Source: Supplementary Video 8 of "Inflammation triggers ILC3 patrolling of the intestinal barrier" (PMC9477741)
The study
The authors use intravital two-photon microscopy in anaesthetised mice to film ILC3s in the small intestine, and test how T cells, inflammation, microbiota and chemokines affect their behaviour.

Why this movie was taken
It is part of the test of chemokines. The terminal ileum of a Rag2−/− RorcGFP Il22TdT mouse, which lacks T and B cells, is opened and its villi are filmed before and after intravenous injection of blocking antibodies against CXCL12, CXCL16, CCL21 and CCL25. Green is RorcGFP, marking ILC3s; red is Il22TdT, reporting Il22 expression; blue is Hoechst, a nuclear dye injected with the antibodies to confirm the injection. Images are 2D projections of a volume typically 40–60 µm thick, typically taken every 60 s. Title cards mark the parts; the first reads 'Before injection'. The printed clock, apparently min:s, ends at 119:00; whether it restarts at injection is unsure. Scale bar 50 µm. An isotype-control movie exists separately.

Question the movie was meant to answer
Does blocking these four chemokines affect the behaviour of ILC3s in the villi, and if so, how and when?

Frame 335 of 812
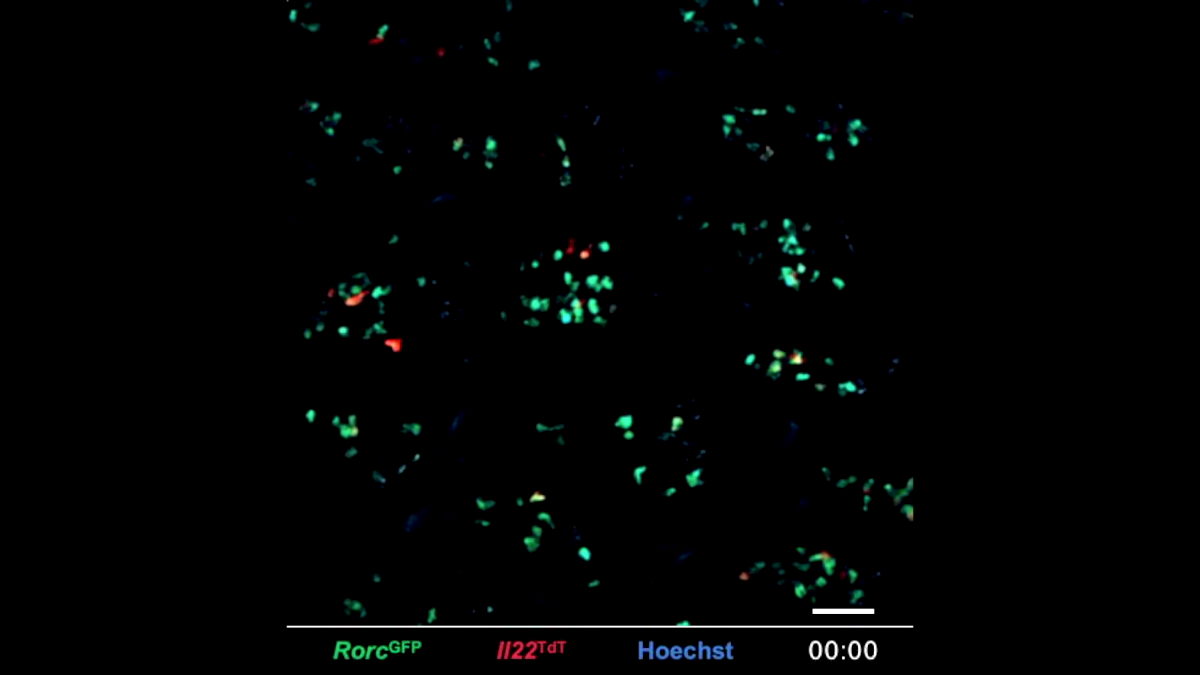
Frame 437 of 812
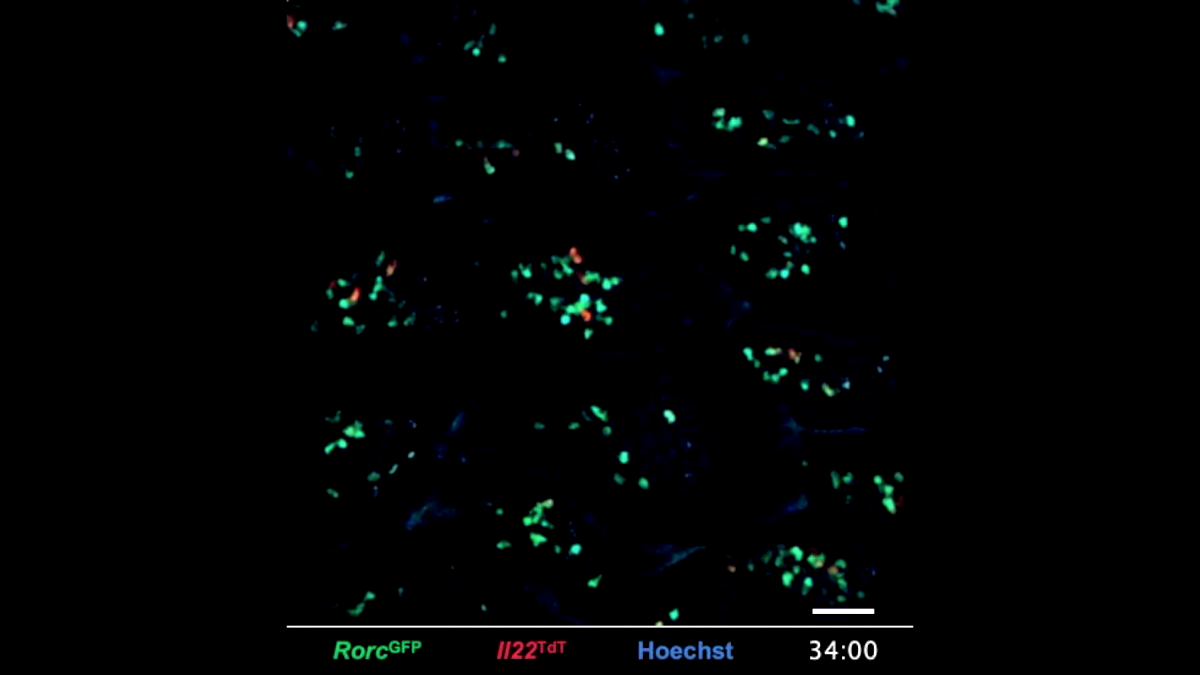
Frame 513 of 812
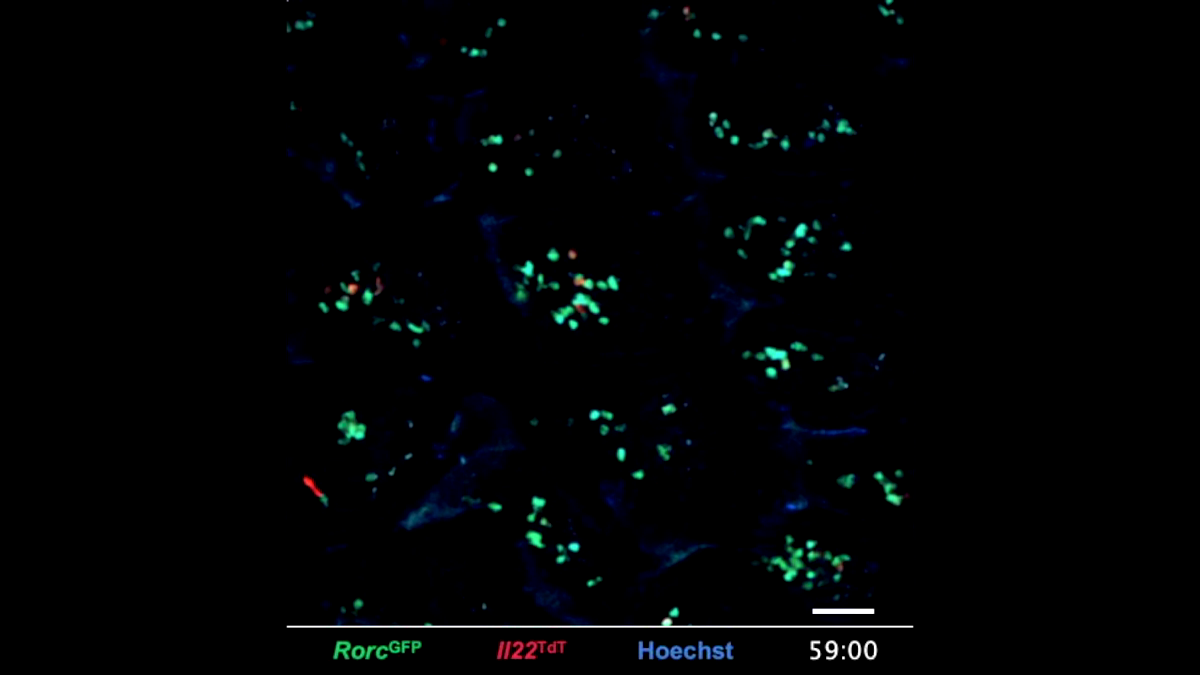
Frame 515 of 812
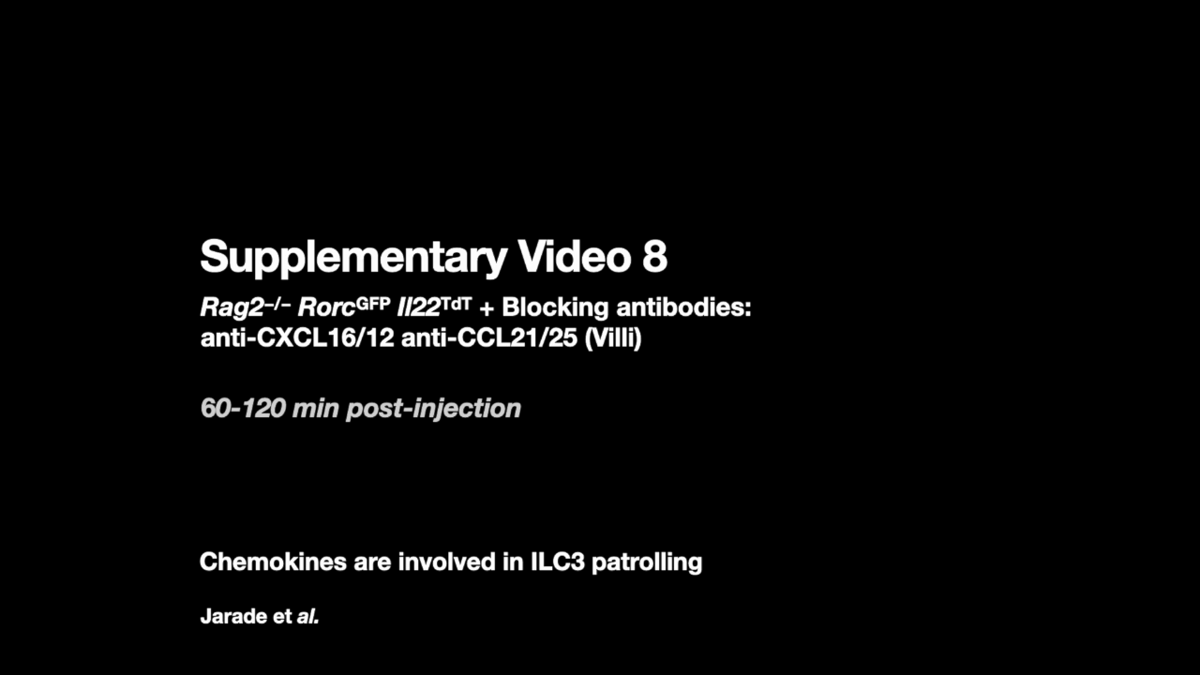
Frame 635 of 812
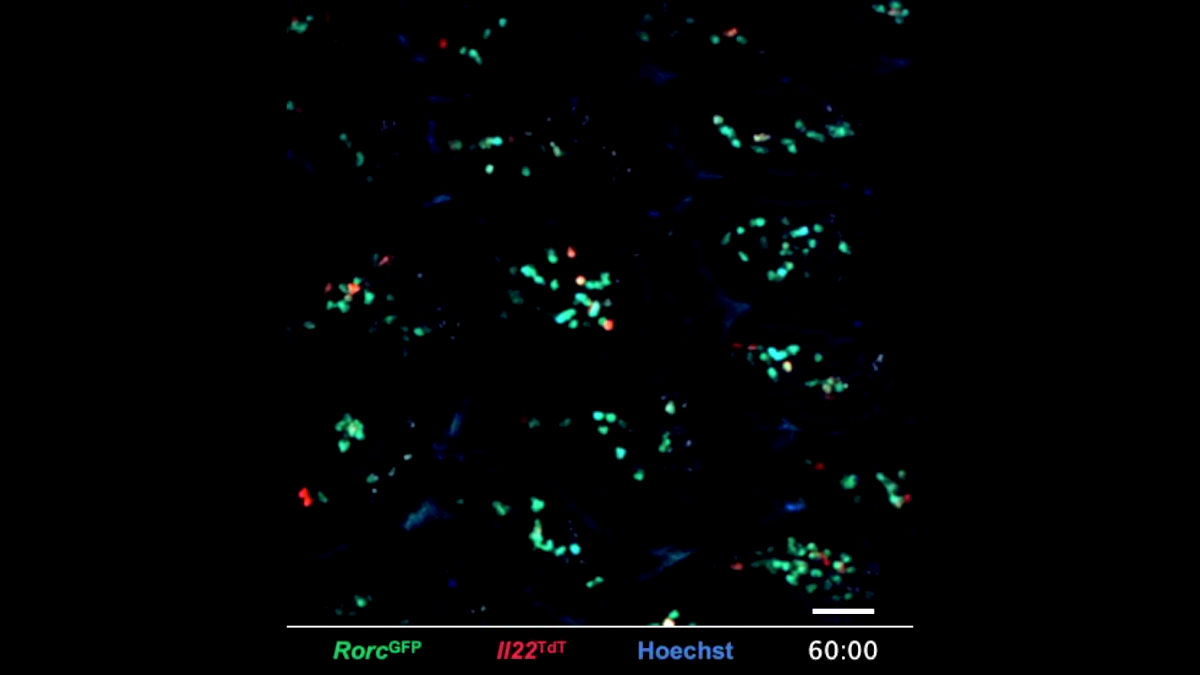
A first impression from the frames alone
Gradual, incomplete confinement that levels off after about an hour. The share of cells staying within 5 µm over 5 min rose from about a third at baseline to 40, 50, 57 and 66% in successive quarter hours, then held at 65-73%. In the isotype movie measured the same way it stayed at 20-29% for 75 min. Slow build-up fits IgG leaving vessels and neutralising matrix-held chemokine; a plateau fits partial dependence. A second isotype movie reached about 43% in its first hour, so tissue condition contributes an unknown part.

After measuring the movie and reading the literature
Gut immune cells slow gradually after chemokine block
In one field filmed after four chemokines were blocked, innate immune cells in the gut villi slowed over about an hour and then stayed slow, but cells in both control recordings also became more confined by the second hour, so the final slow state cannot all be credited to the antibodies.

What cannot be tested comes first: there is one field per condition, no replicate, no visible antibody, no perfusion readout and no usable uninjected two-hour control. The cause of the time course and of its plateau is therefore inference.

ILC3s in the villi of T- and B-cell-deficient mice normally wander. In this one field, about a quarter stayed within 5 µm for 5 min before injection. Afterwards the share was 0.49, 0.58, 0.66 and 0.65 in successive quarter hours, then 0.70-0.78. A pixel-overlap measure that needs no tracking follows the same course (0.25, up to 0.49, then 0.54-0.57). The change of scale between parts was checked on fixed tissue structures. The baseline is thin, one 16-frame clip shown twice, and many fast cells are lost by the tracker.

The reading is only partly supported. In the matched isotype movie motility was unchanged for 50-60 min, and 3 of 3 antibody movies slowed, which favours a real first-hour effect. But the first reader measured the isotype movie only to 75 min. In its later part the confined share climbs to 0.71, and in the second isotype movie to 0.69. So all 4 recordings with a second hour end more confined than they began. The plateau therefore cannot be read directly as the chemokine-independent share of motility.

This control result is itself limited. By overlap the isotype fields end at 0.43-0.44, below the antibody plateau. Green cells with little blue reach only 0.49-0.62, against 0.74-0.77 under antibody, so Hoechst-rich static objects inflate the isotype figure. An excess under antibody probably remains. The isotype cells' longest movements also shrink late, so I no longer claim that isotype movers keep their full range.

Other evidence is mixed. One isotype field was already at 0.46 in its first quarter hour, and the anti-CCL25 field was slowing before injection. Hoechst was faint and late in the main movie, meaning weak delivery or only display scaling; its regional arrival did not track confinement.

The paper already plots most of this. Fig. 4e shows speed falling after about 20 min and flattening near 1 µm/min; Fig. 4g shows further slowing at 2 h with residual movement. This field declines from the first bins, but the clock's zero is uncertain. Extended Data Fig. 5 reports isotype speed unchanged at 2 h, pooled over several movies, against my two-video measurement. Low oxygen slows T cells, so tissue condition is a credible contributor.

Verdict: real, largely in the source paper, mechanism unproven.

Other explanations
1. Tissue condition alone (time, exposure, light, perfusion), about 25%. For: 2 of 2 isotype fields slow by the second hour; Video 10 slows before injection; Hoechst is faint and late in the main movie (non-cell blue 0.12 to 4, against 11-43 across most of Videos 9-11), which could mean poor delivery or only display scaling; lymphocytes slow at low oxygen. Against: Video 9 is not slowed in its first 50-60 min; mice were given oxygen and held at 37 °C.

2. Antibody alone accounts for the plateau, about 10%. For: overlap and low-blue shares end higher in the main movie than in isotype. Against: isotype shares of 0.69-0.71.

3. Hoechst or dead-cell signal counted as static cells, about 5% as a main cause. Main movie: cells in the middle blue/green class still rise from 0.26-0.32 to 0.74-0.77. In isotype Video 9 blue-rich objects reach 0.87, so its late rise is partly inflated.

4. Calibration, drift, repeated frames: rejected as the cause of the trend.

5. Slowing follows local dye arrival: no clear relation in a 3x3 split; dye is a poor proxy for IgG.

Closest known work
PMC9477741 (source, opened): nearest. Same experiment; already plots gradual loss, flattening within the first hour, residual motion and a 2 h value. Differs: a drop at about 20 min and stable isotypes. Left as new: only the second-hour time course in one field and the late confinement in two posted isotype videos.
PMC6423744 (opened): T cells in marrow and tumour slow below 5 mmHg oxygen and speed up with oxygen breathing. Same: tissue condition sets lymphocyte speed. Differs: cell type, organ, no antibody.
PMC6718468 (opened in passages): temperature control in intravital imaging; a confounder only.
PMC8415880 (listing only): ILC2 dynamics in helminth infection.
Searches (27-30, 35-37) returned nothing closer in the openly licensed part of the literature.

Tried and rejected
Delayed-step fit in the main movie: degenerate, no better than an exponential; the clock's zero relative to injection is uncertain. Claim that isotype movers keep their full range: a check supports it (median about 8 µm among movers), but the 90th percentile in a check falls from 12.4 to 7.5 µm in Video 9's second part, so I withdraw it as a clean difference. Strict green-over-blue filter: fails in Video 10, where cells are rendered cyan. Regional Hoechst: no clear relation. Video 5 as an untouched control: too dense and Hoechst-rich.

